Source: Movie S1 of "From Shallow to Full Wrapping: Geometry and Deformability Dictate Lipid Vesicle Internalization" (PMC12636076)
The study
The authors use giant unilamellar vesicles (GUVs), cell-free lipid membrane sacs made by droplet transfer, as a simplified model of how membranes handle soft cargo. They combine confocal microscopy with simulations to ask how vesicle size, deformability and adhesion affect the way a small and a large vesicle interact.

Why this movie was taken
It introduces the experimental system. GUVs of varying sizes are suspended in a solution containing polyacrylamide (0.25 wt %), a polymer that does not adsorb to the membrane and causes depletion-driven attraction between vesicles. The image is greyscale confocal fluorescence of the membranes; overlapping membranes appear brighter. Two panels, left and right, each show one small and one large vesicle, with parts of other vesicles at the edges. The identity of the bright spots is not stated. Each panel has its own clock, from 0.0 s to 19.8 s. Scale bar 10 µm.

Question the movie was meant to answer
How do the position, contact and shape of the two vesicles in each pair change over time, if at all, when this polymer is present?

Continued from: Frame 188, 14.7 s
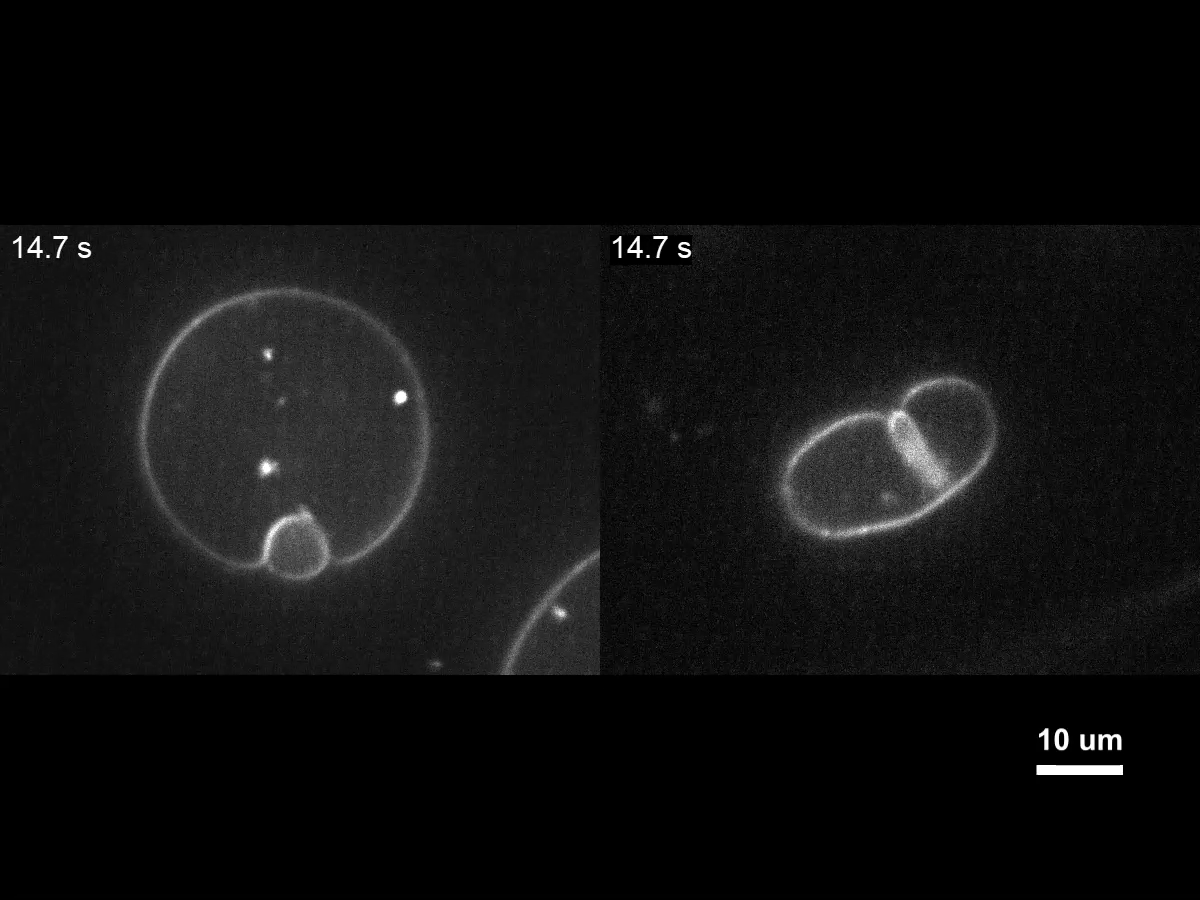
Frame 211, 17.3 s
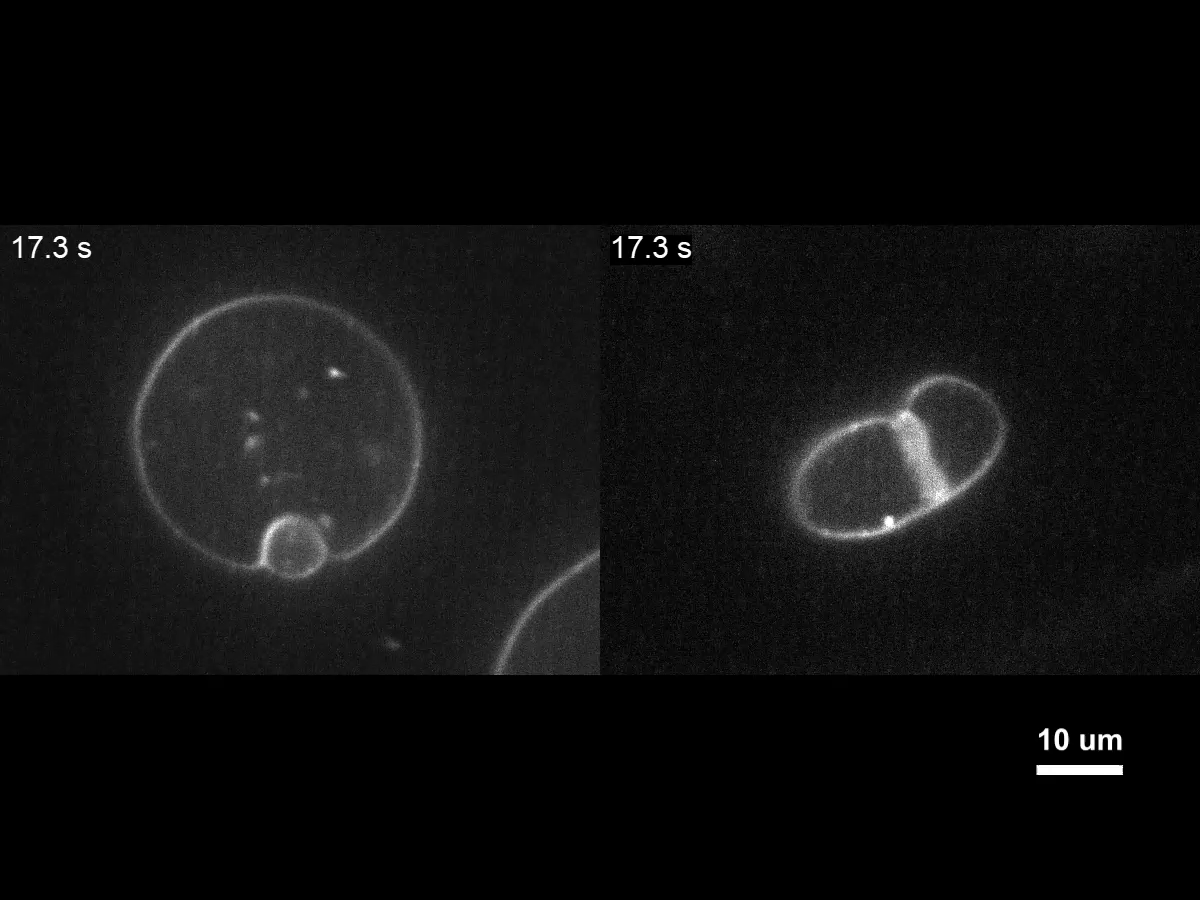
Adhesion, presumably depletion, now holds both pairs in a nearly steady wrapped state, with remaining movement mostly from thermal bending and rotation. On the left, the small vesicle keeps about three quarters of its depth inside the host, and its exposed cap neither closes nor widens. This supports a plateau, though a slow approach to closure would look the same over these few seconds.

On the right, the cargo stays anchored at the notch while its deep end swings roughly 1-2 µm along the opposite flank toward the host's larger lobe. That flank nearly straightens. The deep end's mobility fits my expectation that it is not pinned there, but does not prove it, since adhering fluid membranes can also slide.

The cargo also broadens slightly to about 3 µm, with a hazy, unresolved interior. It might be a flattened sac seen nearly edge-on rather than a true rod; one plane cannot decide. Its connection at the notch persists, so scission is still not shown.

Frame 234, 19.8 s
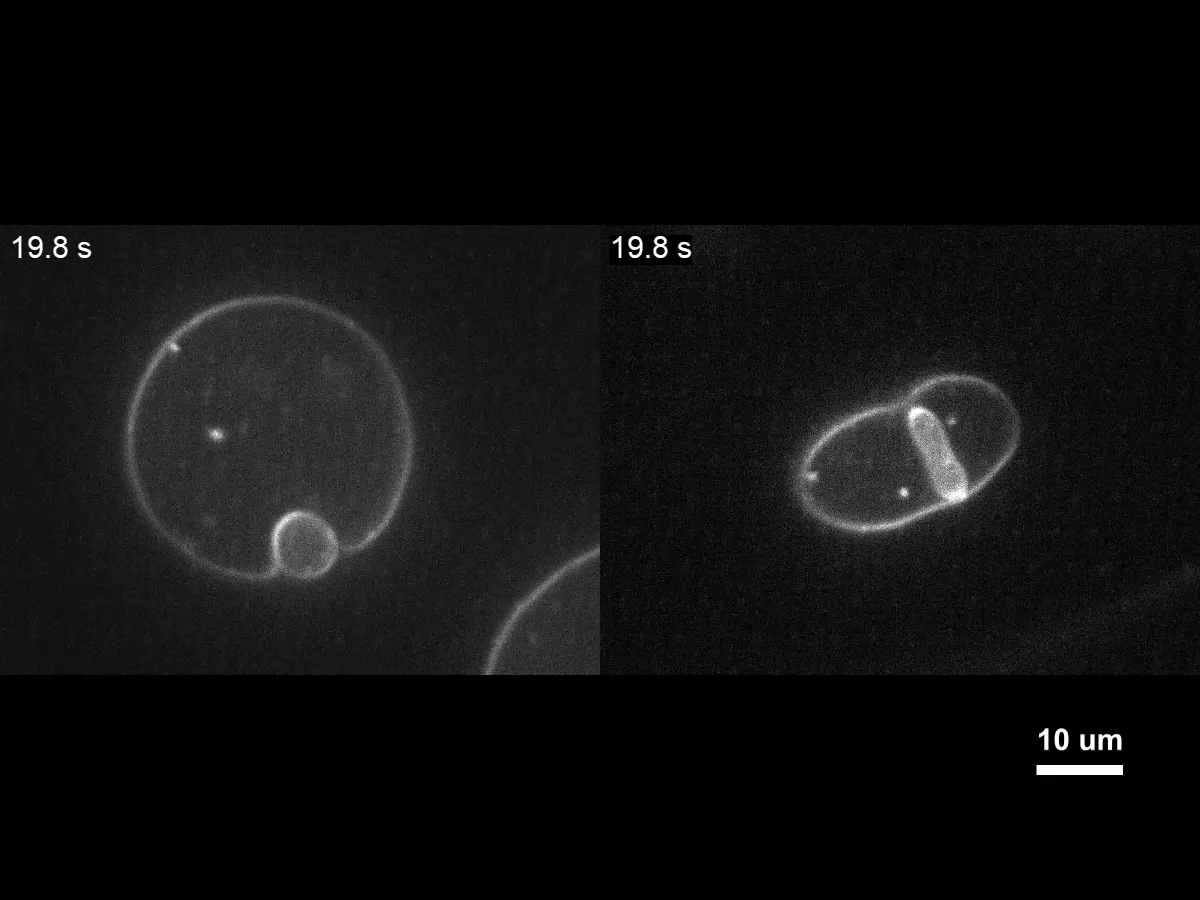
The right-hand cargo stays enclosed, and its link to the outside is again out of sight rather than shown to be broken. Its far end fades by 18.6 s and returns by 19.0 s, consistent with tilting through the focal plane. By 19.8 s it is a sharply outlined body about 11 by 3 µm, so it keeps its own lumen, though a tube and a flattened sac remain possible. Its end near the notch appears as a rounded cap from about 19.0 s, with a thin gap from the host membrane that nearly closes at 19.5 s and shows again at 19.8 s. Similar gaps at 7.1-7.3 and 12.9-13.8 s both closed, so the neck has most likely rotated out of view once more. The mouth could also lie elsewhere, or scission may have occurred; one optical section cannot decide. The other end meets the opposite flank at a bright spot, where two membranes probably overlap in the image; whether they adhere is unknown.

On the left, adhesion, presumably depletion, still holds the cargo in its deep pocket with a small exposed cap, extending the plateau. The host outline is nearly circular again, so little visible slack remains to close the pocket.

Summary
These cell-free membrane sacs have no active machinery, so uptake is a contest between adhesion, presumably polymer depletion, and the cost of bending both membranes. Slack area lets the host form a pocket.

On the right, the deflated small vesicle starts separated by a gap (0.0 s) and makes contact by about 1.4 s, probably by diffusion. The host dents by 3.0 s, holds most of one lobe by 4.0 s and nearly all of the cargo by 5.2-5.8 s. The dumbbell becomes a teardrop, then a blunt rod by 8.6 s, while the host shortens from roughly 36 to 29 µm by 5.2 s and to about 27 µm later, partly perhaps through rotation.

On the left, a gap of 1-3 µm separates the pair until about 3.9 s, when they first visibly touch. Wrapping starts near 6.0 s. The cargo is nearly half wrapped by depth at 7.6 s and about two thirds at 9.6 s. It then plateaus near three quarters to 19.8 s with a cap exposed, passing through a flattened shape but ending nearly round. The host outline becomes smoother as the pocket forms. Neither pair shows fusion or proven scission.

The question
With polymer present, both small vesicles go from lying outside and apart to being wrapped by the large one: touching, then cupped, then deeply enclosed. The right-hand cargo is strongly remodelled and appears wholly enclosed; the left-hand one remains partly exposed. Both hosts change contour. The movie answers clearly that position, contact and shape change (compare 0.0, 4.0, 9.6 and 19.8 s). It answers only partly how complete wrapping is, because one optical section cannot show whether a neck persists. It does not show that polymer is the cause, since there is no polymer-free control, and two pairs cannot separate effects of size from deformability.

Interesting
First, the left pair stayed in contact for about 2 s before cupping, then became nearly half wrapped within about 1.6 s and flattened on the way. The right pair also took about 1.5 s from contact to dent. This could mean a barrier crossed by a fluctuation or by fluid drainage; simulations of soft vesicles at planar membranes predict energy barriers between wrapping states and an oblate shape up to about half wrapping (PMC9933614). Confidence is low from two pairs; measure waiting times in many pairs at different polymer concentrations and membrane tensions.

Second, the round cargo stalled partly wrapped while the deflated one went in almost entirely. Roundness alone need not stop uptake, because a companion movie of the same study shows a nearly spherical cargo being fully engulfed. The left host lost most of its undulation as it wrapped, so shortage of spare area is a good candidate; another companion movie shows a deeply wrapped vesicle becoming fully wrapped after ultraviolet light, which expands the photosensitive membrane. The difference between the pairs is clear, its cause uncertain. Vary osmolarity for each population, record full volumes and follow longer.

Third, a gap opens between the right-hand cargo and the host at the notch at 7.1-7.3 s, 12.9-13.8 s and again from about 19.0 s. The first two closed, so a neck turning out of the focal plane is the likeliest reading, although the last could hide scission. At 19.8 s the other end meets the opposite flank at a bright spot inside the lumen, where external polymer should not promote adhesion. Confidence is moderate for a hidden neck and low for the meaning of the spot. Use fast three-dimensional imaging, differently labelled vesicles, photobleaching across a possible neck and an external dye to test pocket access.

